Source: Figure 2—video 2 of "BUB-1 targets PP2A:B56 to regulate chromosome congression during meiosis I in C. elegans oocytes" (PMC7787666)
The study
The authors film dissected C. elegans oocytes during meiosis I to ask what PP2A does there and how it is targeted. PP2A has a scaffold, a catalytic and a variable regulatory subunit; PPTR-1 is one of two worm regulatory subunits of the B56 family.

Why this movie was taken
It is part of the basic description of where the regulatory subunits are, in an oocyte with no depletion or mutation of the pathway described. PPTR-1 is tagged with GFP at its own gene; mCherry::histone marks chromosomes. Three panels of the same oocyte: left, PPTR-1::GFP (grey, labelled despeckled); middle, mCherry::histone (grey); right, merge (GFP green, histone magenta). Spinning-disk confocal, maximum-intensity projections. The printed clock is in seconds relative to metaphase I (0 = the frame before chromosome separation is detected), from -60 to 380 s in the usable frames. The frame interval is not stated, and many file frames are repeats. Scale bar 10 µm.

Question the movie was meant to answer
Where is PPTR-1 in the oocyte relative to the chromosomes, and does its distribution or level change over meiosis I?

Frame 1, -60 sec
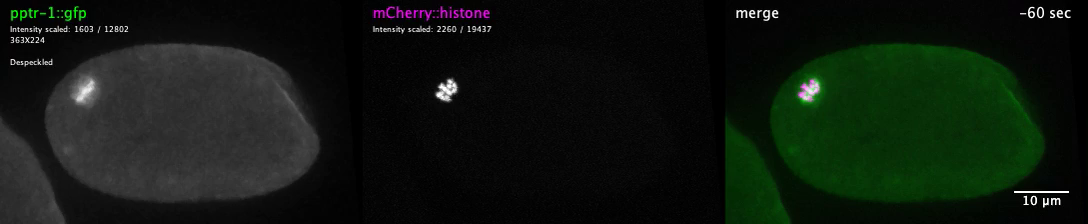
This dissected *C. elegans* oocyte is in metaphase of meiosis I, about a minute before its homologous chromosomes begin to separate. In this species, six bivalents (paired homologues) line up on a small spindle without centrosomes, kept near the cortex so that one set can be expelled into a polar body. Separation requires separase to cut cohesin between the homologues, while kinases such as Aurora B (AIR-2) and BUB-1 act at the midbivalent and around the chromosomes. PP2A opposes kinase activity, and its B56 subunits, such as PPTR-1, help choose where it acts. GFP on PPTR-1 therefore reports where this subunit is, not whether the phosphatase is active.

Histone marks a compact group of chromosomes with paired lobes on either side of a gap, as expected for aligned bivalents. PPTR-1 is strongly concentrated there: its brightest band runs between the lobes, suggesting enrichment at the midbivalent, although a projection cannot exclude overlap from different depths. A weaker halo surrounds the band, probably a pool in the spindle region, and a dimmer pool fills the cytoplasm. The band lies roughly parallel to the nearby cortex, so the spindle axis probably already points toward it. The movie now asks whether PPTR-1 stays between the homologues, moves with them or is lost as they part.

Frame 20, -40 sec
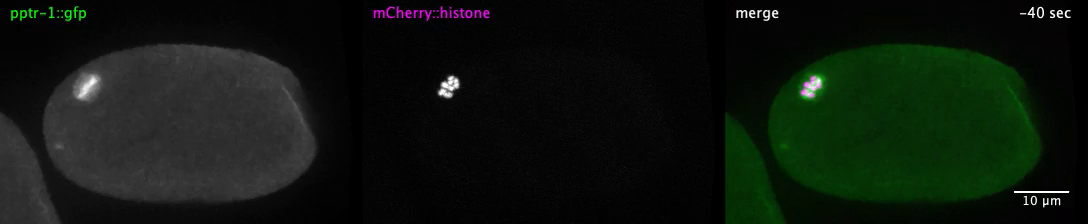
The oocyte is still in metaphase, and its bivalents have become more neatly aligned: histone now shows a tighter group of paired lobes, with no sign that the homologues are parting. PPTR-1 stays between those lobes, and its band, ragged 20 seconds earlier, is now straighter and more even. That the band straightens along with the chromosomes supports midbivalent enrichment over chance overlap in depth, because a pool bound there should line up when the bivalents do.

The weaker PPTR-1 halo is also more compact and sharper at its edge. In *C. elegans* oocytes the meiotic spindle is known to shorten and rotate before anaphase, so the halo may be following a shrinking spindle. With no microtubule marker this is a guess, and a small tilt of the spindle could sharpen both band and halo in projection. PPTR-1 shows no clear loss from the chromosomes or the cytoplasm, so its release, if it comes, has not begun.

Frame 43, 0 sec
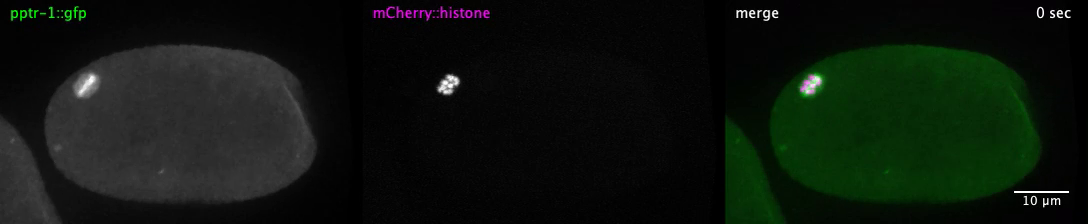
The oocyte reaches the last recorded moment before its homologues visibly separate. Histone still marks closely packed, paired lobes, and PPTR-1 still forms its brightest band in the gap between them, with no clear drop there or in the cytoplasm. PPTR-1 is therefore not visibly depleted from the midbivalent before the homologues part, so any large-scale release must accompany or follow separation. Separase is probably being freed about now, as the anaphase-promoting complex destroys its inhibitor securin, but neither is labelled here.

The weaker PPTR-1 pool around the chromosomes has become a smoother, slightly more compact oval, extending to both sides of the band. This continues the earlier trend and fits a shortened spindle poised for anaphase, although the change is small and spindle tilt could contribute. The band remains roughly parallel to the nearby cortex, so the homologues should separate along an axis pointing toward it.

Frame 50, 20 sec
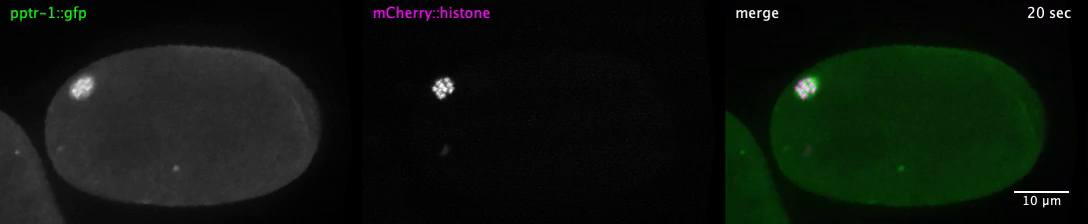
The oocyte has just entered anaphase I by the movie's clock, but its tidy metaphase arrangement is now probably being seen from a new angle rather than coming apart. Histone resolves into more, smaller lobes in a slightly rounder group, yet the group covers almost the same area as at 0 s and has not lengthened along the spindle. Cohesin may already be cut, but neither loosening of the bivalents nor two distinct sets can be shown here.

PPTR-1 stays strongly enriched and its chromosome-associated total does not fall, so it is not broadly lost at separation onset. It no longer forms one midbivalent band: it is a patchwork among and around the lobes, inside the persisting halo. A roll or tilt of the spindle is the likelier cause, because the oocyte's outline and cytoplasmic spots shift in the same step and the cytoplasm of this oocyte and its neighbour dims together. In another wild-type oocyte of this study the PPTR-1 band stays straight at this stage. Movement of some PPTR-1 onto chromosomes remains possible.

A faint histone patch about 11 µm from the spindle may be sperm DNA brought into view by that shift, but its identity is uncertain.

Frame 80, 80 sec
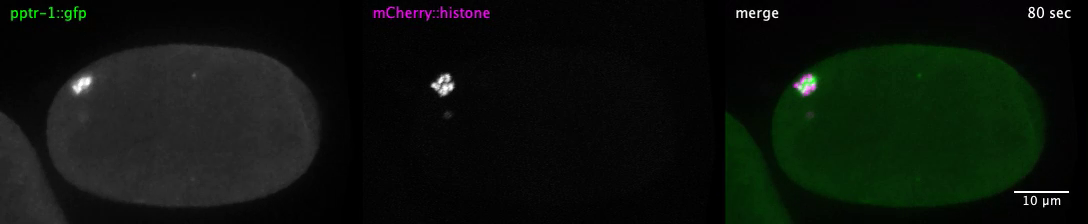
The oocyte's homologues are moving apart in anaphase I, leaving PPTR-1 concentrated between them. Histone has gone from a tight rosette to a looser set of larger lobes with open gaps, though two clean sets are still not resolved. PPTR-1 regains its elongated shape by 40 s, then narrows into two or three joined bright masses, mostly in gaps flanked by histone and roughly parallel to the cortex. This early return supports spindle tilt as the cause of the patchwork at 20 s, and weakens the idea that PPTR-1 moved onto the chromosomes.

Known midbivalent ring components persist between separating homologues in these oocytes, BUB-1 among them (PMC6679583), so PPTR-1 probably stays with such material or the forming central spindle. Its surrounding halo shrinks and fades while the central masses brighten by at least a tenth. The total around the chromosomes falls by roughly a fifth, so part of the peripheral pool is lost and part may move inward.

The small histone patch, faintly associated with PPTR-1, approaches the spindle from about 11 to 5 µm, fastest before 40 s. Cytoplasmic streaming could carry it; sperm DNA remains a possibility.

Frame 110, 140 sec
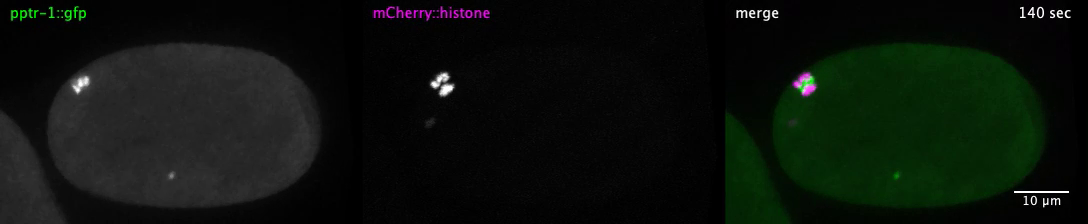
The oocyte is progressing through anaphase I, with its homologues drawing into two sets and PPTR-1 still held mainly between them. The open rosette of histone lobes gradually becomes fewer, larger masses: one group faces the nearby cortex, the other the oocyte interior. Chromosomes within each set are probably being gathered together as the sets move apart, although the gap is still small.

PPTR-1's joined masses remain bright but become narrower and more clearly notched, while the surrounding halo fades further. The total PPTR-1 around the chromosomes falls by about a third since 80 s, and cytoplasmic signal barely changes. This supports retention of a core in midbivalent-derived material or the central spindle, while the surrounding pool is lost gradually rather than in an abrupt release.

The small histone patch drifts about 3 µm toward the oocyte's end and away from the spindle, arguing against directed approach and favouring streaming. A histone-free PPTR-1 focus near the far cortex is prominent only at 140 s; it may be a cytoplasmic particle entering the imaged volume.

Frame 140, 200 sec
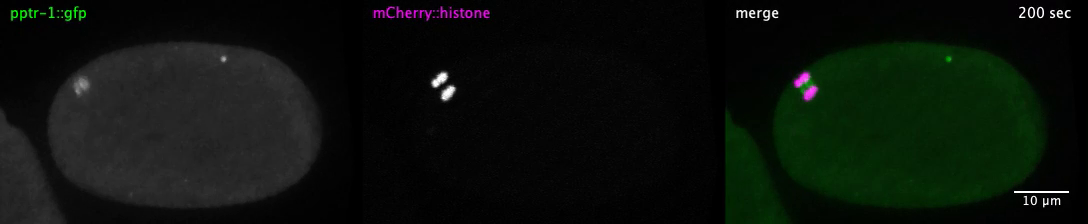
The oocyte now has two clearly separate homologue sets, and PPTR-1 is leaving the space between them. Histone forms two compact bars, roughly parallel to the nearby cortex and about 3 µm apart centre to centre, as expected for mid to late anaphase I with one set facing the cortex for extrusion.

PPTR-1 dims modestly by 160 s, then falls steeply through 180 and 200 s, its joined bright masses blurring into a weak patch mostly between the sets. Steady cytoplasmic PPTR-1 and bright histone argue against general bleaching or focus loss. The earlier "gradual loss" therefore now becomes faster local loss, well after separation began. The subunit probably loses its docking sites as midbivalent-derived rings disassemble; BUB-1, a candidate B56 anchor, is known to decline during anaphase. Release into the cytoplasm and local degradation cannot be distinguished here.

From 160 s a histone-free PPTR-1 focus drifts about 5 µm along the opposite long side from the 140 s focus, consistent with a streaming particle, while the small histone patch fades almost from view.

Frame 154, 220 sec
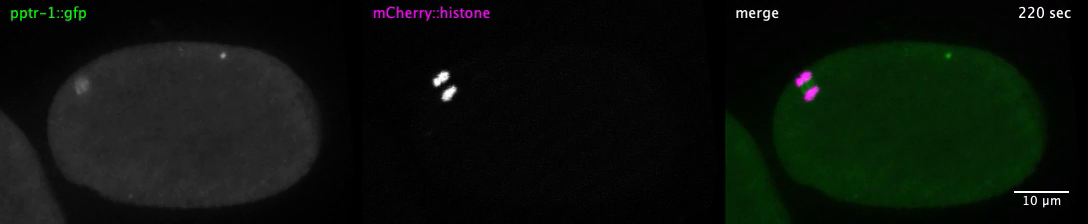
The oocyte continues through late anaphase I while PPTR-1 keeps leaving the space between its homologue sets. The patch there dims again, and its last brighter masses blur into a faint, nearly even haze, still above the cytoplasmic level. The bound pool is probably dissolving as its midbivalent-derived scaffold comes apart. BUB-1 is likewise known to become diffuse as it declines in late anaphase (PMC6679583), so a single fading pool could explain the haze, although a separate weak pool in the central spindle remains possible. Cytoplasmic PPTR-1 shows no matching rise, but such a small pool would be diluted in so large a cell, so release and degradation both remain possible.

Histone still marks two compact bars, with no clear loss of brightness. They are about 0.2 µm farther apart than 20 seconds ago, a small step that continues a steady separation since 160 s. PPTR-1 does not build up on either set.

A shallow dent appears in the cortex away from the spindle. Cortical contractions are known to accompany polar body extrusion, but one time point cannot establish that here.

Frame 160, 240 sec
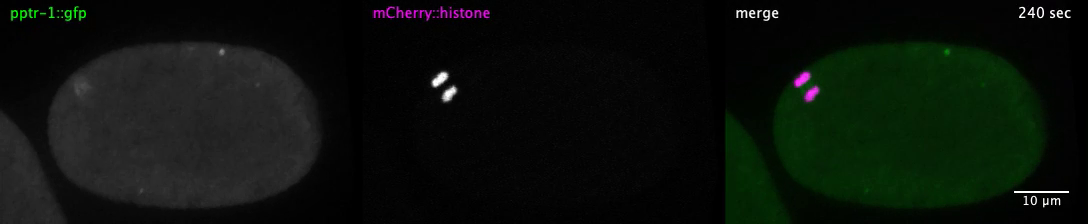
The oocyte has now lost almost all of its concentrated PPTR-1 from between the homologue sets. The haze seen 20 seconds ago has dimmed again, leaving a faint patch only modestly above the cytoplasm, with no discrete foci inside it. Cytoplasmic PPTR-1 looks unchanged and histone stays bright, so the loss remains local to the spindle. The last bound PPTR-1 is therefore draining away without shifting to another site, probably because its binding sites are being dismantled or dephosphorylated as anaphase kinase activity falls.

Each homologue set looks smoother and more bar-like, and the notch in the cortical set has largely filled in, which may reflect chromosomes packing together or a slight tilt. The sets are just over 3 µm apart and gained only about 0.1 µm in this interval, so separation has slowed while PPTR-1 continues to leave.

The cortical dent seen at 220 s is no longer evident, which weakens any link to sustained contraction; no polar body has formed yet.

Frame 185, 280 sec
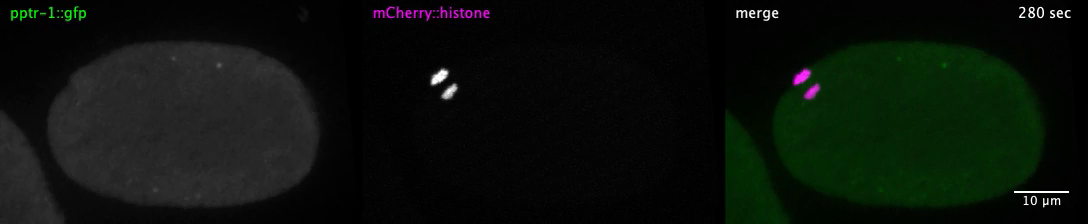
The oocyte now appears to be starting polar body extrusion, and its PPTR-1 has almost left the space between the homologue sets. The faint patch weakens by 260 s and is at most a trace above cytoplasm at 280 s. Cytoplasmic PPTR-1 stays at a similar level, and neither chromosome set gains the subunit, so loss of spindle binding is nearly complete.

By 280 s the cortex has flattened and indented slightly beside the outer homologue set, which now lies at the edge of the cytoplasm. The sets reach about 3.3 µm apart at 260 s and gain nothing more by 280 s, so the cortex begins to change shape as chromosome separation stalls. This fits actomyosin furrowing around the spindle, known from other work in these oocytes (PMC10569601), but myosin is unlabelled and the whole outline has shifted somewhat. No closed polar body is visible.

Histone in the inner set looks dimmer than in the outer one, probably because of depth or tilt rather than loss of chromatin.

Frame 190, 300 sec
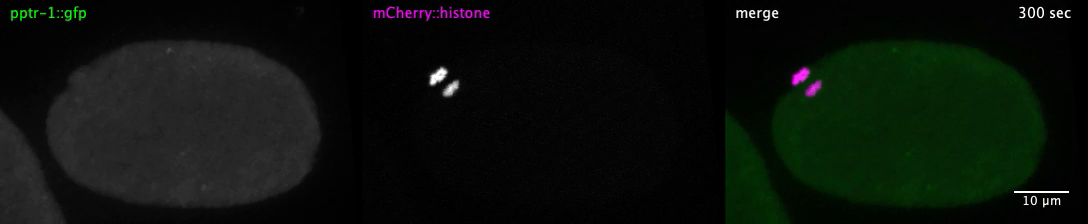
The oocyte is holding its homologue sets apart while the cortex next to them stays deformed, which strengthens the case that polar body extrusion has begun. The dent beside the outer set is still present and looks somewhat sharper, unlike the brief dent at 220 s, and that set remains at the very edge of the cytoplasm. Actomyosin contraction around the spindle probably shapes this notch, but no closed polar body is visible.

The sets are still about 3.3 µm apart, although the line joining them turns by roughly 10 degrees. The outer set shows its notch again and the inner one looks slightly dimmer, so a small roll or tilt of the spindle is likelier than chromatin change. The notch's return also favours tilt over lasting chromosome packing as the reason it filled in at 240 s.

The last trace of PPTR-1 between the sets is now indistinguishable from cytoplasm, and neither set shows rebinding, while the cytoplasmic pool persists.

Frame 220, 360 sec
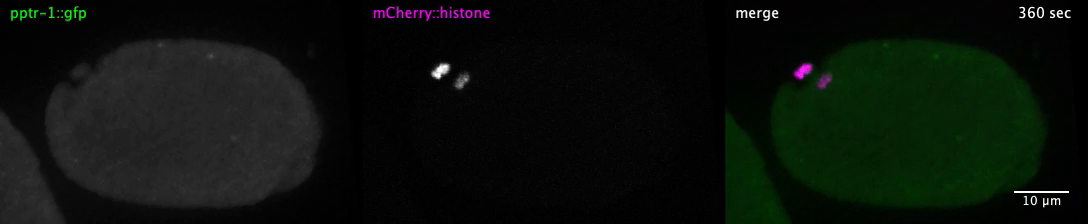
The oocyte is now pushing its outer homologue set into a first polar body. From 320 s a small bud rises where the cortex was dented, and by 340 s a deep cleft sets it apart from the oocyte. The outer set lies in this bud and the inner set just inside the oocyte, probably as a contracting actomyosin ring closes between them. Complete scission cannot be confirmed without a membrane marker. A lobe also forms at the oocyte's far end by 360 s; shallow ingressions across the whole cortex are known at this stage (PMC10569601).

The sets also resume separating, from about 3.3 to 4.3 µm, so the earlier standstill was a pause. The line joining them turns by about 20 degrees, mostly by 320 s, so rotation may contribute to the measured distance.

The bud contains PPTR-1 at roughly cytoplasmic level, probably enclosed with ordinary cytoplasm; neither chromosome set recruits it. Histone in the inner set dims sharply and looks granular only at 360 s, while the outer stays bright. Movement toward the edge of the imaged depth is likelier than chromatin loss.

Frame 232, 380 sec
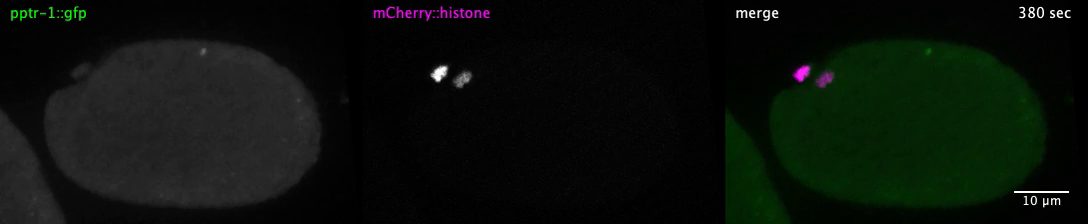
The oocyte is finishing meiosis I, with its outer homologue set in the budding polar body and its inner set retained just inside the cortex. The sets stay about 4.4 µm apart while the line joining them turns by about 10 degrees, so this interval brings rotation rather than further separation. The deep cleft beside the bud opens into a broader step, and a lobe at the oocyte's far end smooths out, probably because cortical contraction is relaxing, though a roll of the oocyte could contribute. Scission remains unproven.

The inner set stays dim and granular but looks broader, and its total histone signal recovers by about half since 360 s. That recovery favours depth or tilt over chromatin loss; slight loosening of its chromosomes before meiosis II is possible.

PPTR-1 rebinds neither set nor the space between them, while its cytoplasmic pool persists. The movie therefore shows PPTR-1 concentrated between homologues in metaphase and early anaphase, then lost locally: its surrounding pool shrinks from metaphase on, removing about half of the total by 160 s, and its bright core goes mostly between 160 and 260 s. Whether it returns for meiosis II lies beyond this recording.

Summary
In this oocyte, PPTR-1 can steer PP2A to the meiotic spindle, where phosphatase activity would oppose kinases such as AIR-2 and BUB-1. From -60 to 0 s the bivalents align, and PPTR-1 forms its brightest band between the paired homologues, with a weaker, shrinking halo around the chromosomes and a dim cytoplasmic pool. At 20 s the band looks patchy, probably because the spindle tilts. By 80–140 s the homologues are drawing apart and PPTR-1 remains mainly between them, probably on midbivalent-derived material or the central spindle, while its halo keeps fading; about half of the chromosome-associated total is gone by 160 s. The bright core then falls steeply to 200 s, when two sets lie about 3 µm apart. Only a trace is left at 280 s and none is detectable at 300 s. The sets pause about 3.3 µm apart from 260 to 300 s. The cortex indents from about 280 s, a bud rises from 320 s, and the outer set lies in the budding polar body by 340–380 s, with the sets about 4.4 µm apart at the end. Scission is not demonstrated.

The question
The movie answers this clearly for the broad pattern and partly for fine location. PPTR-1 is concentrated among the chromosomes in metaphase, most strongly between homologues (-60 to 0 s), and stays between them in early anaphase (80–140 s). Its halo declines from metaphase onwards and its core leaves mostly between 160 and 260 s, without building up on either set; none returns by 380 s. The cytoplasmic pool persists but looks modestly dimmer across the whole movie; the neighbouring oocyte dims in parallel, so bleaching or a shift of the sample is likelier than regulation, and neither explains complete loss at the spindle while histone stays bright in the outer set. Another wild-type oocyte of the study loses PPTR-1 at a similar time. Projection leaves chromosome surface (including kinetochores), midbivalent and spindle pools incompletely separated. One oocyte cannot show variability, and GFP does not report phosphatase activity or distinguish release from degradation.

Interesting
First, PPTR-1 outlasts the start of separation by over two minutes, and its halo is lost well before its core. BUB-1 behaves similarly: its kinetochore pool goes first, then the pool between the chromosomes becomes diffuse and leaves in late anaphase (PMC6679583). In a companion movie of the study, an oocyte depleted of BUB-1 shows no PPTR-1 at the chromosomes. PPTR-1 may therefore simply follow BUB-1. Confidence is high for the delay, moderate for this link, and low for a separate late central-spindle pool. Imaging PPTR-1 with BUB-1, AIR-2 and tubulin, plus photobleaching and docking-site mutants, would test this.

Second, histone-free PPTR-1 foci appear and drift in the cytoplasm (20, 200, 280 and 380 s), and similar foci occur in the companion oocytes. They could be P granules, whose assembly PPTR-1 promotes in zygotes (PMC4296509). Confidence is high that they are real particles, low on identity. A P-granule marker such as PGL-1 would test it.

Third, a small histone patch with faint PPTR-1 lies away from the spindle (clear at 20 s, nearly gone by 200 s) and comes within about 5 µm of it in projection. It may be sperm DNA, which could carry or recruit PPTR-1. Streaming moves sperm DNA, but in control zygotes of another study it stayed at least 18 µm from the spindle (PMC11288632), so this would be unusual. Confidence is low. Labelling sperm chromatin before mating and imaging deeper volumes would show whether it is paternal.

